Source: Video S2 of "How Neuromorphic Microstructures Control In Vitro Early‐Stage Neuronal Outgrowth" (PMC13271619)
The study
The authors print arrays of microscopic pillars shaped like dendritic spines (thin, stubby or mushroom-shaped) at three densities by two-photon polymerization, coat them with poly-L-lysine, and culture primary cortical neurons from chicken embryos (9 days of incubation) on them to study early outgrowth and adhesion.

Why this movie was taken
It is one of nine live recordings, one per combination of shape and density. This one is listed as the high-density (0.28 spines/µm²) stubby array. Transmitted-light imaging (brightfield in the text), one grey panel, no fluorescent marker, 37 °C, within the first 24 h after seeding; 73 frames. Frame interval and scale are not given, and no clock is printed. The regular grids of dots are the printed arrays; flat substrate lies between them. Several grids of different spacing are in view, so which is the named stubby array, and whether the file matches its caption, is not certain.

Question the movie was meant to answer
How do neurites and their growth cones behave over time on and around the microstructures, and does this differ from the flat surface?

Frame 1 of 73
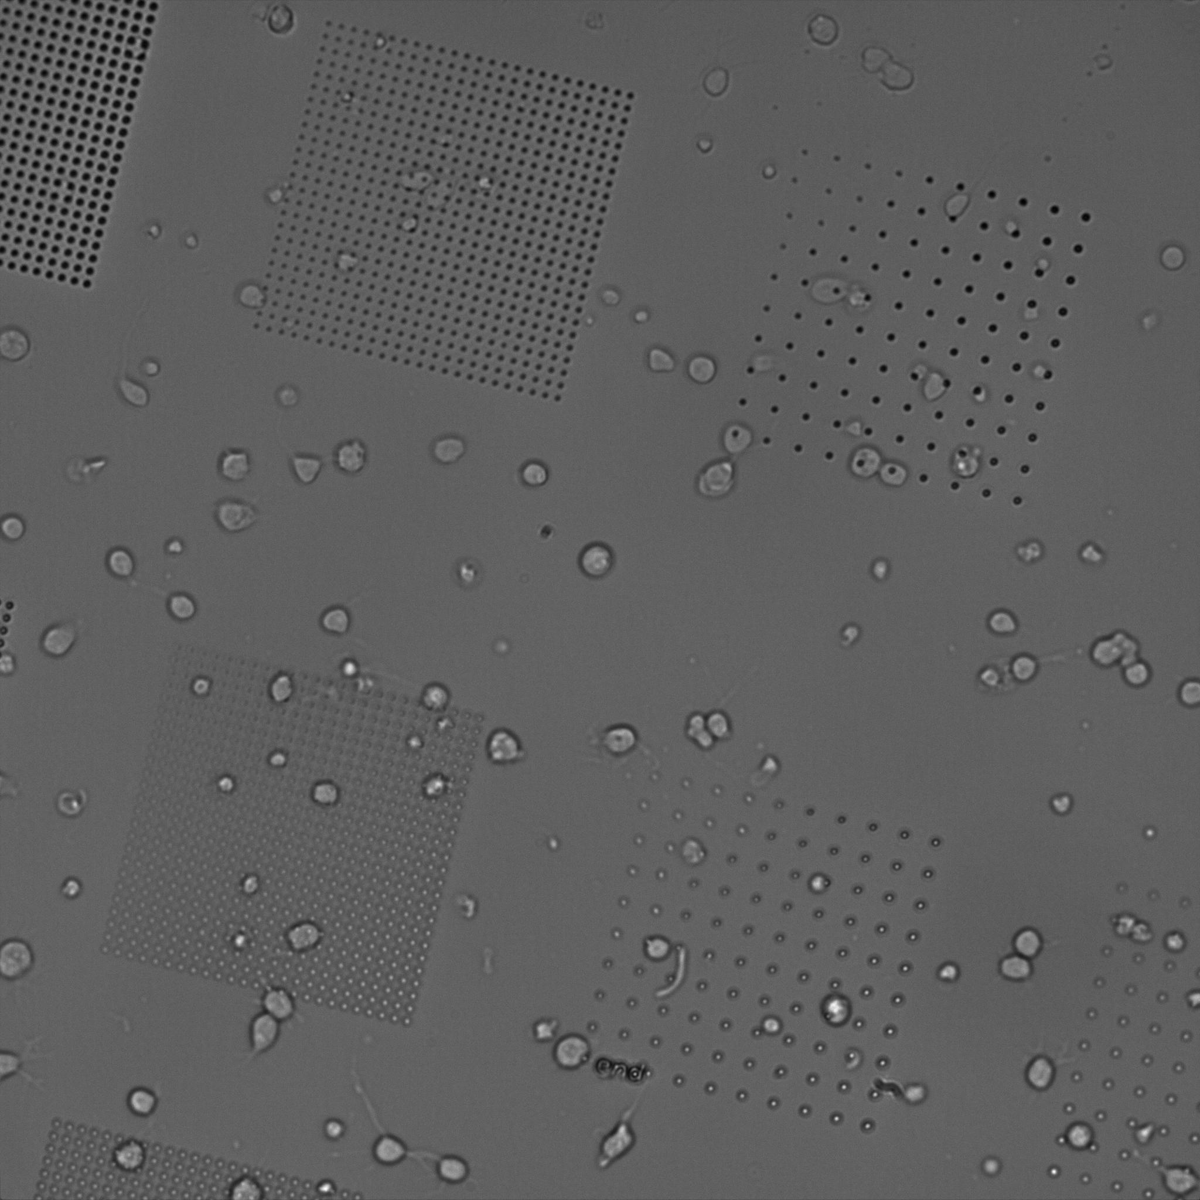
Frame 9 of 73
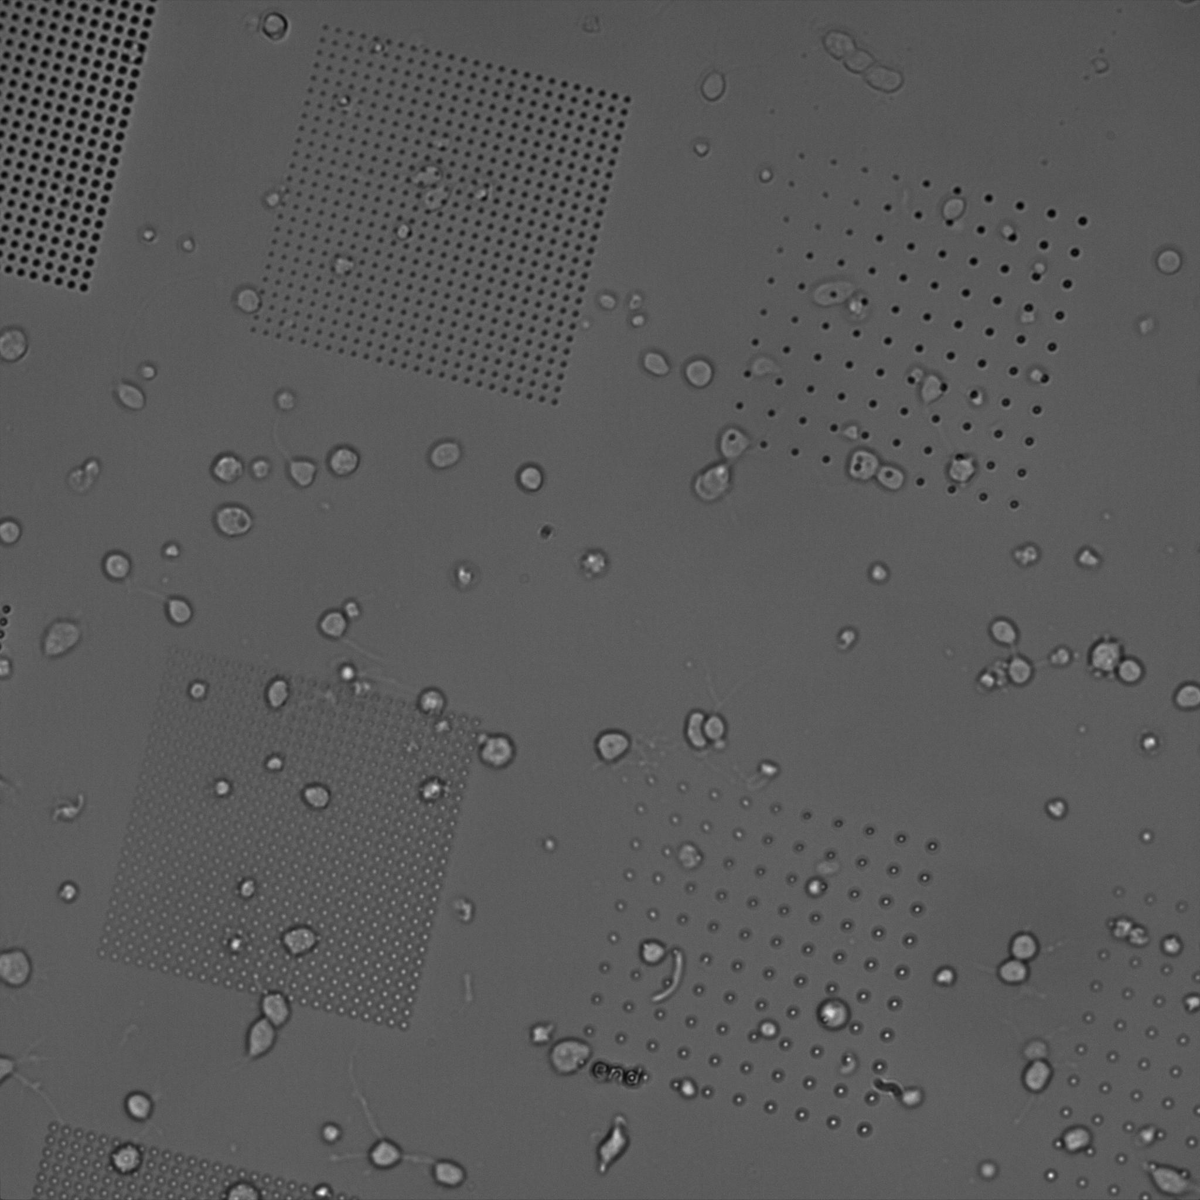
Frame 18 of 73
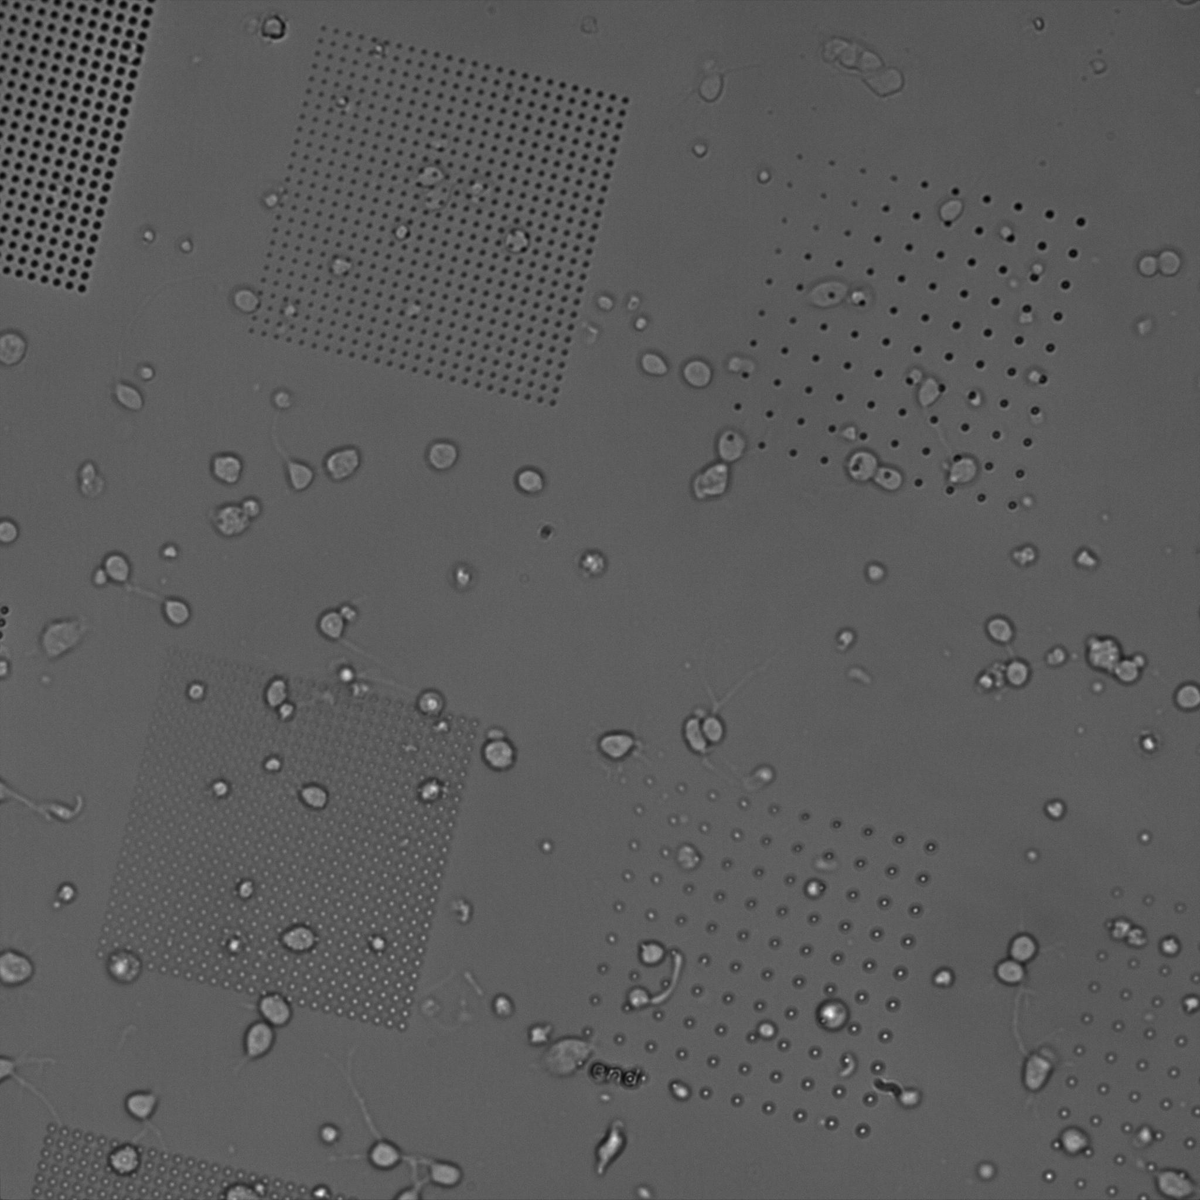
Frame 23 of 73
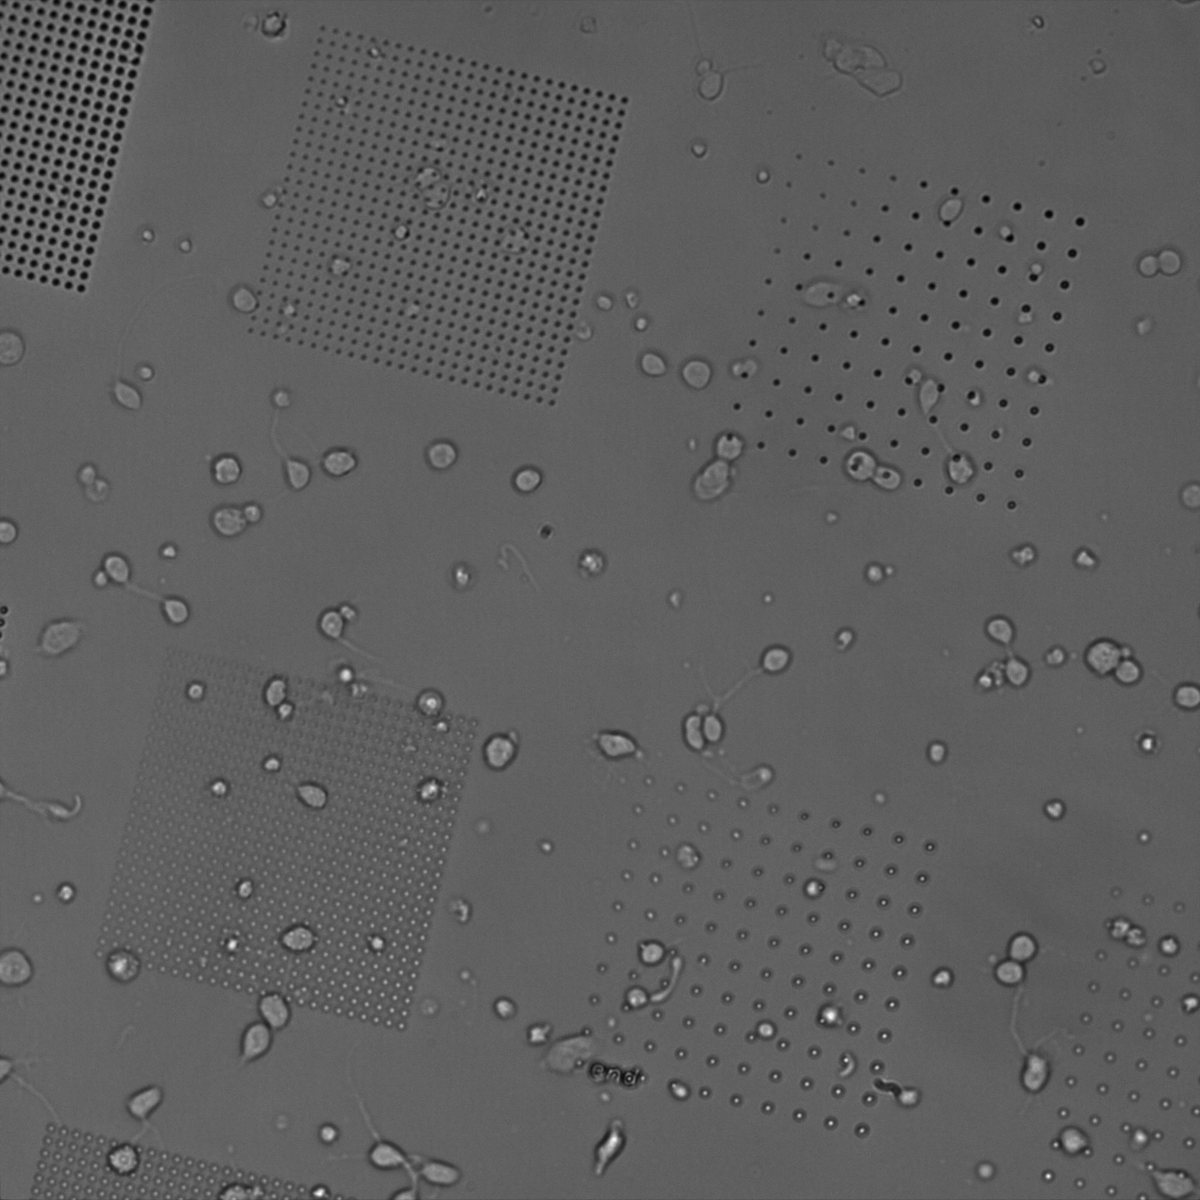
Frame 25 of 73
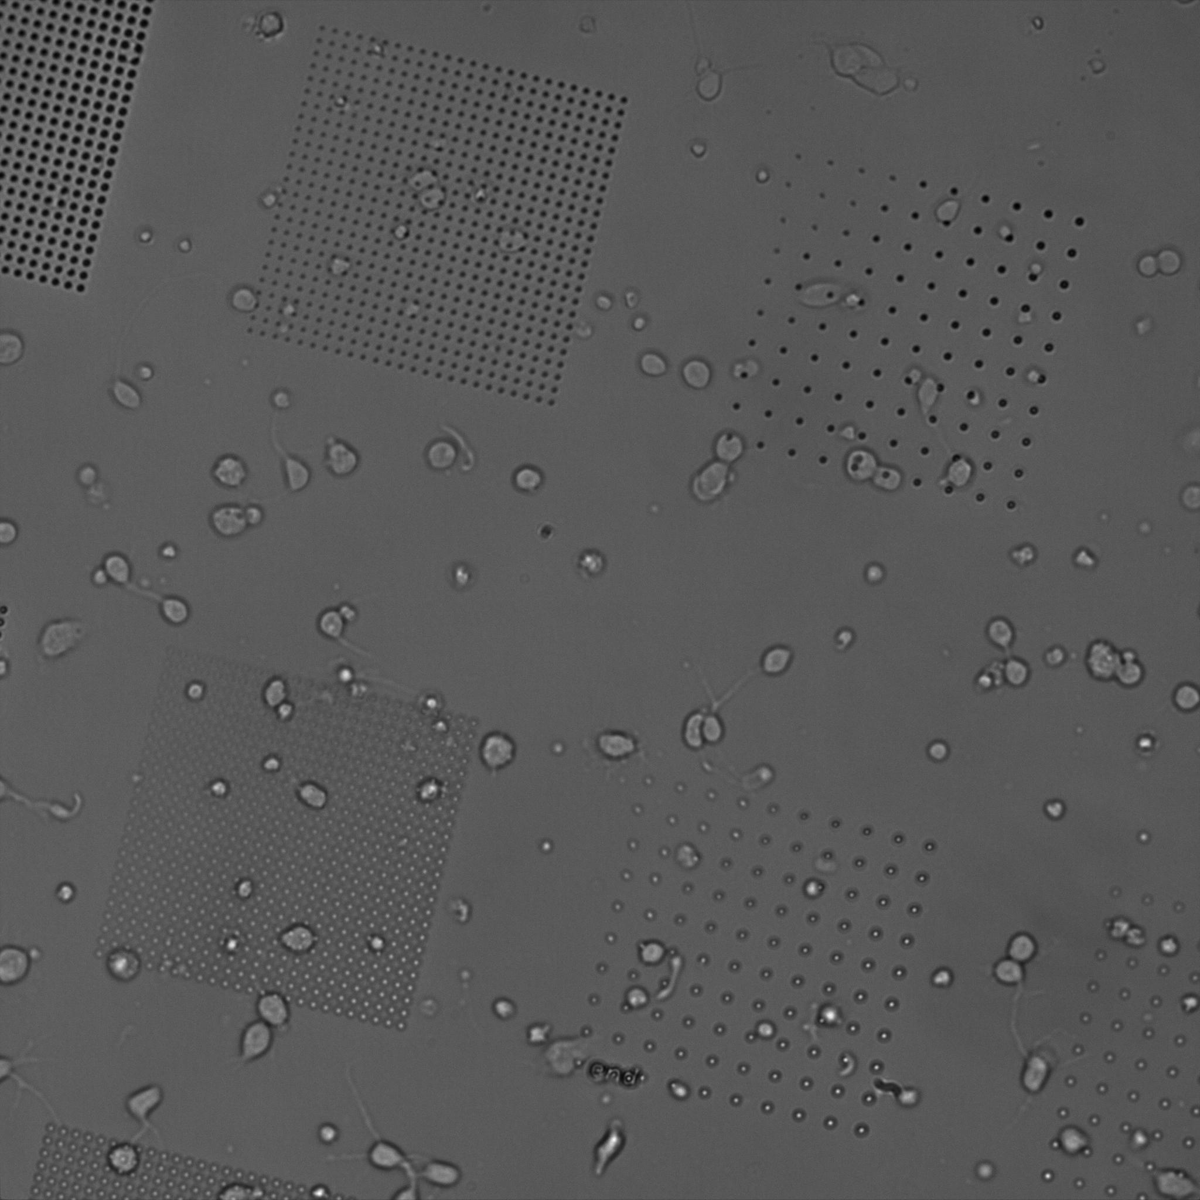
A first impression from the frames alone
A link present at the start shortens, stretches and breaks while one partner elongates toward a third cell. Seen: the two somata are bridged at frame 1, come about a tenth closer by about 34-36, then move apart by about a third as the bridge thins, becomes ragged and breaks near frame 67. The upper soma elongates along a thin thread to the left-edge cell. Inference: competing tension may select which early contacts survive. Poor anchorage or local degeneration could give the same break.

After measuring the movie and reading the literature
A nerve cell leaves one partner for another
In one group of three young nerve cells, the middle cell sprouted a thin thread toward a new neighbour and later shifted its body that way, while its older link faded and frayed without clearly snapping and the old partner stayed in place.

Tests that came out against or could not be done come first. Causation needs laser cutting of the thread, myosin relaxation or a force measurement; none is possible from a movie. A systematic count of linked triplets was not made. No clear break was found, the waviness measure did not confirm straightening of the bridge, and the old partner did not move or visibly recoil. The evidence is 1 of 1 measured trio.

Three cells lie on flat ground beside the lower dense array. A and B are joined by a thin process from the first frame; C sits at the left edge. A-B distance falls from 75.9 to about 70.9 px by frames 28-36, then rises to 90.2 px: a 7-8% approach and a 27-29% separation, slightly smaller than first reported. After drift is removed, A stays within about 2 px on each axis, while B ends about 14 px left and 6 px up. The shrinking B-C distance is the same movement seen from the other side.

B shows a sprout facing C at frame 29 and a faint thread is visible from about 33 to 50. Sustained separation begins at about 47-50. Thread first, body second, is the usual order of soma translocation (PMC11790904). Against a simple pull, B was nearest to A while the thread was already out.

Bridge contrast drops from 10.0 to about 2, but cell-core brightness falls and array dots reverse, so focus contributes. Ragged pieces appear beside B from 63-67, yet a weak line from A's tip remains at 70-73. The link fades and frays; rupture is not shown. Early contrast loss precedes the separation, so local weakening cannot be excluded.

In Video S3 a linked soma follows its process onto an array while its old link persists as a faint bent process: 1 of 4 other movies, with no third cell. Crops of S5 and S7 show linked pairs approaching or staying stretched; S1 was only glanced at.

The best account is soma translocation with a passively remodelled trailing link. Competing tension is possible but untested. The source text read, Figures 1-2 and the captions do not report it; supplementary image panels, including S6, and Figures 3-5 remain unviewed. Neurite tension moving somata is known at network scale (PMC3904852, PMC3222678), and a probably closer paper could not be opened. What remains is one ordinary example of modest interest.

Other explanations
1) Competing tension between two contacts selects the surviving link (the reader's view), about 20%. For: B moves along the A-C line, the thread precedes the move, C tapers toward B, and the bridge looks wavy at 29-45 and straighter at 55-61 by eye. Against: the waviness measure shows no clear straightening (1.4-2.2 px at most sampled frames in both periods); A is not displaced and shows no visible recoil; no clear break; S3 gives a similar move with no third cell. A firmly anchored A would also stay still, so not excluded.
2) Local weakening, withdrawal or poor anchorage of the bridge first, freeing B, about 12%. For: contrast falls from about 33-41, before sustained separation, by about fourfold overall against less than twofold for core brightness. Against: it coincides with the focus change; no beading is seen before the move. The reader's refutation test therefore came out undecided.
3) Drift, focus or floating particles only, about 3%. Against: the motion survives drift subtraction and A stays still. Focus explains part of the fading, and particles beside B disturb single-frame centroids (for example 43 and 45).

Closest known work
Nearest opened: PMC3904852 (passages): locust neurons; neurite tension plus substrate adhesion drive migration into clusters, untargeted branches retract; its force diagram shows a cluster pulled by several links along the net force. Same: multi-link pull. Differs: insect cells, days, network scale.
PMC3222678 (passages): neurons coupled by straight neurites; the stronger puller drags neighbours. Differs: imaging shown at 3 DIV, fasciculated neurites, clusters.
PMC11790904 (passages): leading-process extension raises membrane tension and triggers somal translocation. Same: process first, soma later. Differs: olfactory interneurons, no trailing link to another soma.
PMC5478281 (passages): tension against adhesion in axon zippering; shafts, not somata.
PMC6783273 (passages): migration and outgrowth shape rat cortical networks; no tension test in what I read.
PMC9856751 (abstract start only): mechanical tearing of Drosophila dendrites in pruning.
PMC2717249 (Anava 2009, neurite tension in network development): not in the open collection, unread; may be closer.
Left as new: only the single-trio example, in first-day chick cortical culture, of a fading link with a thread toward another cell.

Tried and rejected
Halo segmentation failed after about frame 46 and merged particles with B; replaced by bright-interior tracking, which still misses B in frames 67 and 70 and C in several late frames. Whole-frame drift sums were replaced by two static objects; one registration run crashed. Contrast as a width measure was rejected because focus changes it. The waviness measure did not confirm the straightening seen by eye and is unreliable at 63-65 (4.5-5.3 px). Control neurites were compared by eye only. No count of linked pairs was made, so no frequency is claimed.

